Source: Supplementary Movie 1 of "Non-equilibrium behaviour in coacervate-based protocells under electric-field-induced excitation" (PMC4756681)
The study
The authors make membrane-free droplets (coacervates, used as synthetic protocell models) by mixing positively charged poly-L-lysine (PLL) with a negatively charged 21-nucleotide single-stranded DNA (ss-oligo). They apply electric fields of different strengths and film the droplets. There are no living cells.

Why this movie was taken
It is one of a series at different field strengths; here the field is 10 V/cm, applied along the microfluidic channel (80 µm wide, 25 µm deep). The droplets, at about 1:1 charge ratio, sit in phosphate buffer in a line along the channel. PLL carries FITC (green) and ss-oligo carries Cy5 (red); where both are present the overlay looks yellow. Confocal fluorescence is combined with the optical (grey) image. Single panel. The recording covers about 20 s of real time, played at 5 times real speed and 5 frames per second, so about 1 s per frame. No clock is printed, and the field polarity is not marked. Scale bar 50 µm.

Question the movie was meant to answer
At this field strength, do the droplets' position, size, shape, number or internal appearance change over time, or not?

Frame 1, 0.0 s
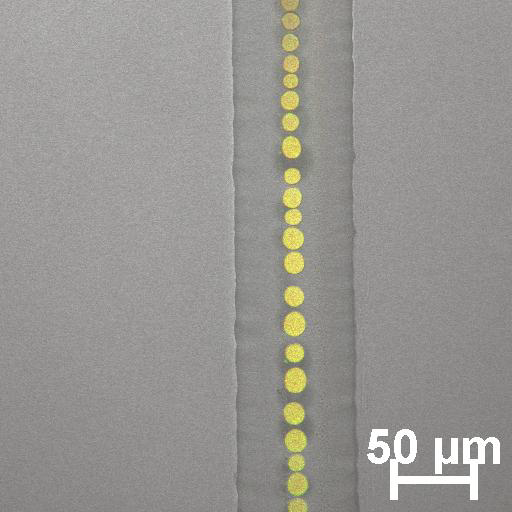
The droplets here are complex coacervates: poly-L-lysine, a polycation, and a 21-nucleotide single-stranded DNA, a polyanion, pair up, release their small counterions and separate from the buffer as a dense, polymer-rich liquid. No membrane encloses them, so each droplet is held together only by reversible ion pairing and its low interfacial tension. Near 1:1 charge the two polymers largely neutralise each other, leaving little net charge for a field to pull on. A field can still act on any surplus charge at the surface, drag ions and water past the droplet, or pull the two polymers in opposite directions. In other coacervate studies, strong enough fields drive internal circulation and open water-filled vacuoles. The experiment asks whether 10 V/cm, along the channel, is enough to do any of this.

At the start, about twenty separate droplets, roughly 9 to 14 µm across, sit in single file near the channel's midline. Nearly circular outlines show that interfacial tension dominates their shape. FITC-PLL and Cy5-oligo overlap throughout each droplet, with no resolvable vacuole or segregated region, so the polymers are still mixed. Some neighbours nearly touch without having fused. The dimmer droplets toward the ends of the line probably reflect uneven illumination or focus, rather than different composition. One frame cannot show whether the field is already acting.

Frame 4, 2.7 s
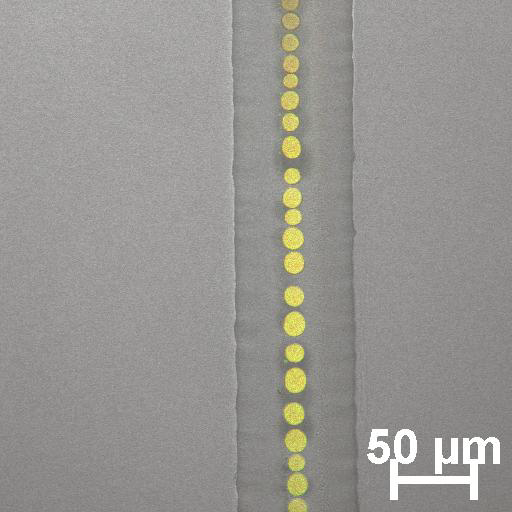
The droplets stay put and keep their form over these 2.7 s, so nothing here shows the field driving them. Each holds its place to within about 0.5 µm, a net drift below roughly 0.2 µm/s. If the field is on throughout, a freely suspended droplet with a typical colloidal mobility (about 10⁻⁸ m²/V·s) would have moved some 27 µm along the channel. Near charge balance probably leaves little net charge to pull on, but electroosmotic flow could cancel the migration, or the droplets could be stuck to a channel surface; the frames cannot separate these.

Internally, FITC-PLL and Cy5-oligo remain overlapped with no vacuole, so ion pairing appears to keep the polymers mixed. The fine speckle changes randomly between frames, as noise would, so circulation can be neither seen nor excluded. Outlines are unchanged and even the closest neighbours stay separate.

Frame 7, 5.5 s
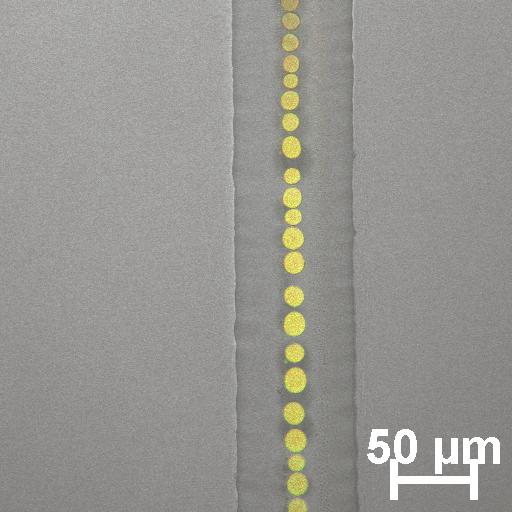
The two polymers now begin to part slightly along the channel while the droplets themselves stay put. Averaged over the complete droplets, Cy5-oligo shifts toward the droplet face farther from the scale bar relative to FITC-PLL: the difference between the two halves changes by about 2%, in nearly every droplet at once and with no matching change across the channel. Opposite pulls on polyanion and polycation would do this, so the field has probably just come on, with the anode toward the far end. The tilt is too small to see by eye in one droplet, and both polymers still fill each droplet without a vacuole.

Each droplet keeps its place to within about 0.3 µm. If the field acts from about 3 s, the apparent mobility, net of any water flow, is around 10⁻¹⁰ m²/V·s or less, about a hundredfold below the typical colloidal value.

A few droplets are slightly longer along the channel than across it, but they were so before the polymers tilted and stretch no further. Contact with a channel surface or slow relaxation of a low-tension liquid therefore explains these shapes better than field stress. Surface pinning would also help explain the absence of drift, though this is a guess.

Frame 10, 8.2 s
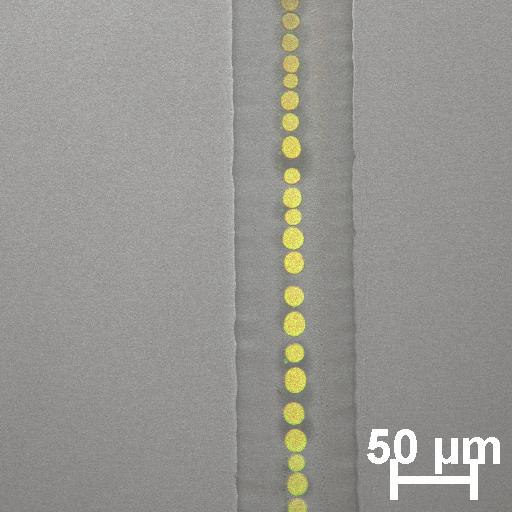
The slight parting of the polymers deepens through 8.2 s: the Cy5-oligo tilt toward the far-end face of the droplets, relative to FITC-PLL, is now about 3% from half to half. DNA accounts for nearly all of it, as expected if the short strands move more easily through the liquid than the longer PLL, though their chain lengths are not compared here. Ion pairing still limits the separation, since both polymers fill each droplet with no visible vacuole.

As whole bodies the droplets do not respond: place, size, outline and number are unchanged, and any net drift since the start is below about 0.04 µm/s. Their stillness strengthens the case for surface contact. Thermal motion alone should carry a free droplet of this size roughly 0.8 µm along the channel in 8 s, whereas neighbouring droplets shift relative to one another by only about 0.1 µm. A tiny speck with mostly FITC-PLL signal, beside a droplet in the half of the line nearer the scale bar, also holds its place and is probably stuck to the droplet or the channel wall. If the droplets are stuck too, their lack of drift says little about their net charge.

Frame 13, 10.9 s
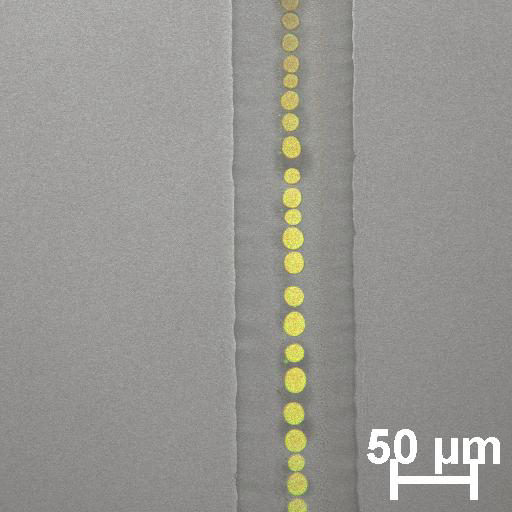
The droplets stay in place through 10.9 s, but their polymers are now tilted by about 4 to 5% from half to half, with Cy5-oligo weighted toward the far-end face and FITC-PLL slightly the other way. Every complete droplet shows the same sign, so this is a collective, field-like polarisation and not random exchange. It remains far too small to open a vacuole or a visible boundary.

The droplets nearest the end farther from the scale bar also dim, by roughly 12 to 15% since the last note. FITC and Cy5 fall together and the droplets do not shrink, so a change of focus toward that end is likelier than loss of DNA.

The constant gaps add one point. A field along the line should polarise each droplet and make neighbours attract end to end, yet even the closest pairs neither draw together nor fuse. Either that attraction is too weak at 10 V/cm, or surface contact, still only a guess, holds the droplets in place. Their diameters hold to within about 0.3 µm, which for a 12 µm droplet limits any volume change to roughly 7%, so the field causes no large swelling, shrinkage or loss of material.

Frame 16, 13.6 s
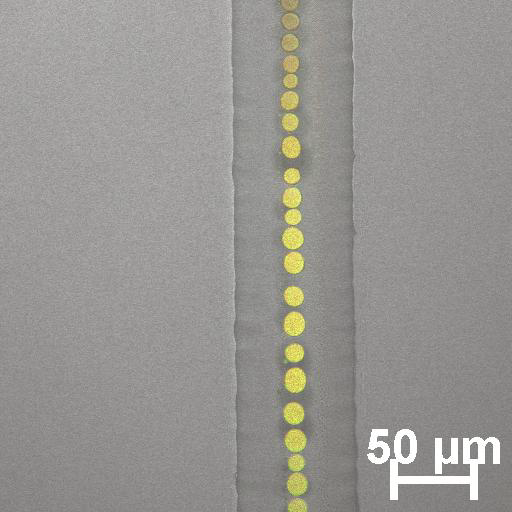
The droplets hold a slightly polarised steady state through 13.6 s. The Cy5-oligo tilt toward the far-end face stays near 4% and no longer clearly grows, so the pull of the field on the two polymers is probably balanced by ion pairing and by diffusion back. Number, outlines, gaps and place are unchanged, and neither polymer clears from any region to leave a vacuole.

The longer record strengthens the case for surface contact. Over 13.6 s, thermal motion alone should move a free droplet of this size about 1 µm along the channel. A nearby wall might halve that, yet neighbouring droplets shift relative to one another by only about 0.1 µm. Adhesion to a channel surface is therefore probable, though still inferred. If so, the absence of drift says little about net charge, whereas the small internal tilt shows that the charged polymers inside can still respond.

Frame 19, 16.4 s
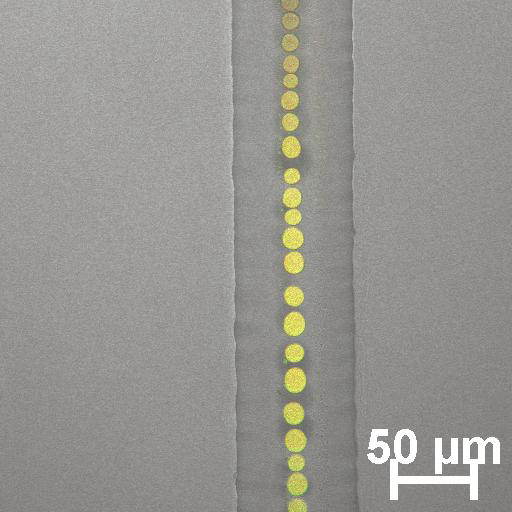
The droplets keep both their places and their slight internal polarisation through 16.4 s. The tilt of Cy5-oligo toward the far-end face, relative to FITC-PLL, is about 5% from half to half. Droplets toward the scale-bar end have a faint FITC-rich edge, part of which was there from the start and is probably channel misregistration. The rest appeared with the tilt and lies on the side facing the scale-bar end, as expected if the field draws PLL and DNA in opposite directions. Ion pairing keeps this separation small, and there is still no vacuole.

Outline, number and gaps are unchanged. Any net drift since the start is below about 0.02 µm/s, and surface adhesion remains a probable but unproven reason for it.

Small droplets sitting beside larger neighbours keep their size, so polymer is not visibly passing from small to large through the buffer. Such coarsening is probably too slow to see here, because interfacial tension is low and little free polymer is likely to be dissolved.

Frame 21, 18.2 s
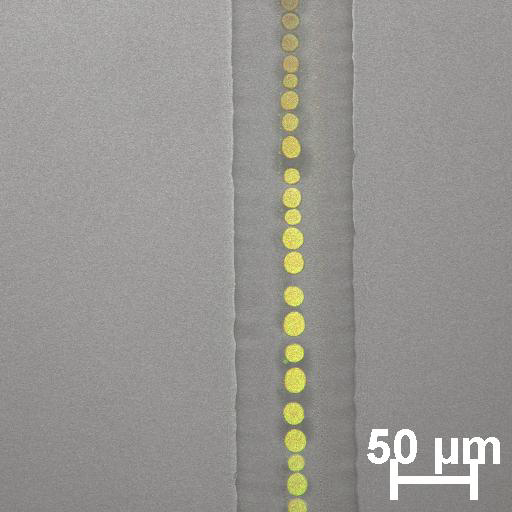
The droplets keep their place, outline, number and gaps at 18.2 s, and their polymers remain slightly tilted along the channel, by about 4%. The effect of 10 V/cm is therefore confined to the inside: it shifts the polymers a little but does not move, stretch or hollow the droplets.

A rough force estimate makes this unsurprising for shape. At 10 V/cm, electrical stress on a 12 µm droplet is equivalent to only about 4 × 10⁻⁹ N/m, whereas interfacial tensions measured for condensates run from about 10⁻⁶ to 10⁻⁴ N/m, near 6 × 10⁻⁵ for polylysine with heparin (PMC8514506). Interfacial tension should therefore keep the droplets compact, whether or not they are stuck.

The inside is different. The field drops about 12 mV across a droplet, negligible for one ion pair, but a free strand with some 20 charges would gain several times the thermal energy. A tilt of only a few per cent suggests that pairing with PLL cancels most of that pull. Droplets toward the far end dim again, in FITC and Cy5 together, which still points to focus. Internal circulation remains invisible with this uniform labelling.

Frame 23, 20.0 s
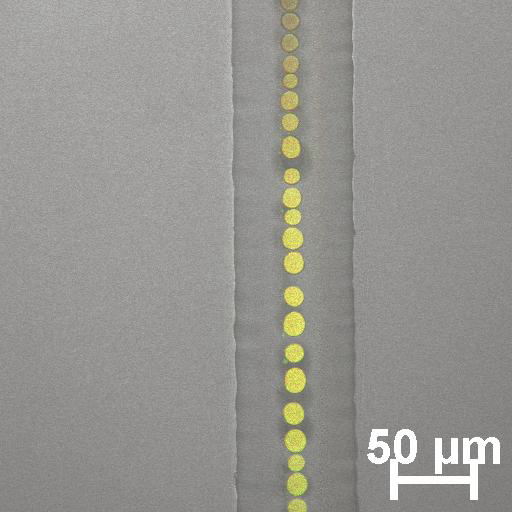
The polymers mix back evenly as the recording ends: the tilt between Cy5-oligo and FITC-PLL falls from about 4% to within error of its starting value in roughly 2 s. Such a quick return probably means the field was switched off shortly before the end, and it shows that the polarisation is reversible, as expected for a liquid held by exchangeable ion pairs. No field marker confirms the switch.

As whole bodies the droplets end as they began: place, outline, size and number show no resolvable change, no vacuole has formed, and any net drift averaged less than roughly 0.02 µm/s. Surface adhesion remains the probable reason, although crowding in the line could also slow a free droplet's wandering.

The droplets toward the far end are now about a quarter dimmer than at the start, in stages and in both dyes alike, so this is not evidence of selective DNA loss. Toward the scale-bar end FITC is slightly brighter and Cy5 unchanged. Opposite trends at the two ends suit a shift of focus better than bleaching. The movie does not rule out weak internal flow or a response slower than 20 s.

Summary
The droplets are membrane-free liquids in which cationic PLL and anionic ss-oligo are held together by reversible ion pairing. Interfacial tension keeps them compact. At 0.0 s about twenty droplets, 9 to 14 µm across, lie in single file, and up to 20.0 s they keep the same order, gaps, outlines and number. Any net drift along the channel averages below about 0.02 µm/s, and no vacuole opens.

Inside, the polymers do respond, weakly and reversibly. From about 3.6 s Cy5-oligo shifts toward the far-end face of the droplets relative to FITC-PLL. The half-to-half difference changes by about 4 to 5% by 10.9 s, holds to about 18 s and is gone by 20.0 s. This timing probably marks the field going on and off, with ion pairing limiting the separation. The far-end droplets also dim by about a quarter, in both dyes together, most likely through focus.

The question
No for position, size, shape and number: at 10 V/cm these do not change over 20 s, within about 0.3 µm, and no vacuoles form. Comparing 0.0 s with 20.0 s shows this, and 5.5, 10.9 and 16.4 s show no temporary change in between. For internal appearance, nothing is visible by eye, but averaging over all droplets reveals the slight polymer tilt. In the companion recording at 30 V/cm, evidently of the same row, the same tilt is roughly twice as large and vacuoles open in several droplets, so their absence here is a real difference. The movie cannot establish why the droplets stay put, because neither the field timing nor their freedom to move is marked. Uniform labelling could hide circulation, and slower responses remain possible.

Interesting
First, DNA and PLL tilt in opposite directions and then recover in about 2 s. I am confident of the shift, since it appears in nearly every droplet, only along the channel and only mid-recording. Its cause as opposite pulls on the two polymers is likely, not proven. Reversing polarity, swapping dyes and recording the field with separate raw channels would test it.

Second, the droplets barely wander: neighbours shift relative to each other by about 0.1 µm, where free droplets should move over 1 µm in 20 s. Adhesion to the channel is probable, perhaps through PLL on a negatively charged surface. It can be overcome, because droplets move and merge in the companion recordings at 40 and 50 V/cm. In another study, lysine/aspartate coacervates on a passivated surface migrated at only 3.84 V/cm (PMC11053090). Passivated channels and zero-field tracking would test this.

Third, the far-end droplets dim while FITC rises by about 7% at the other end. Opposite trends argue against bleaching, and the equal loss of both dyes without shrinkage argues against DNA leaving. A shift of focus is likely; z-stacks would settle it.

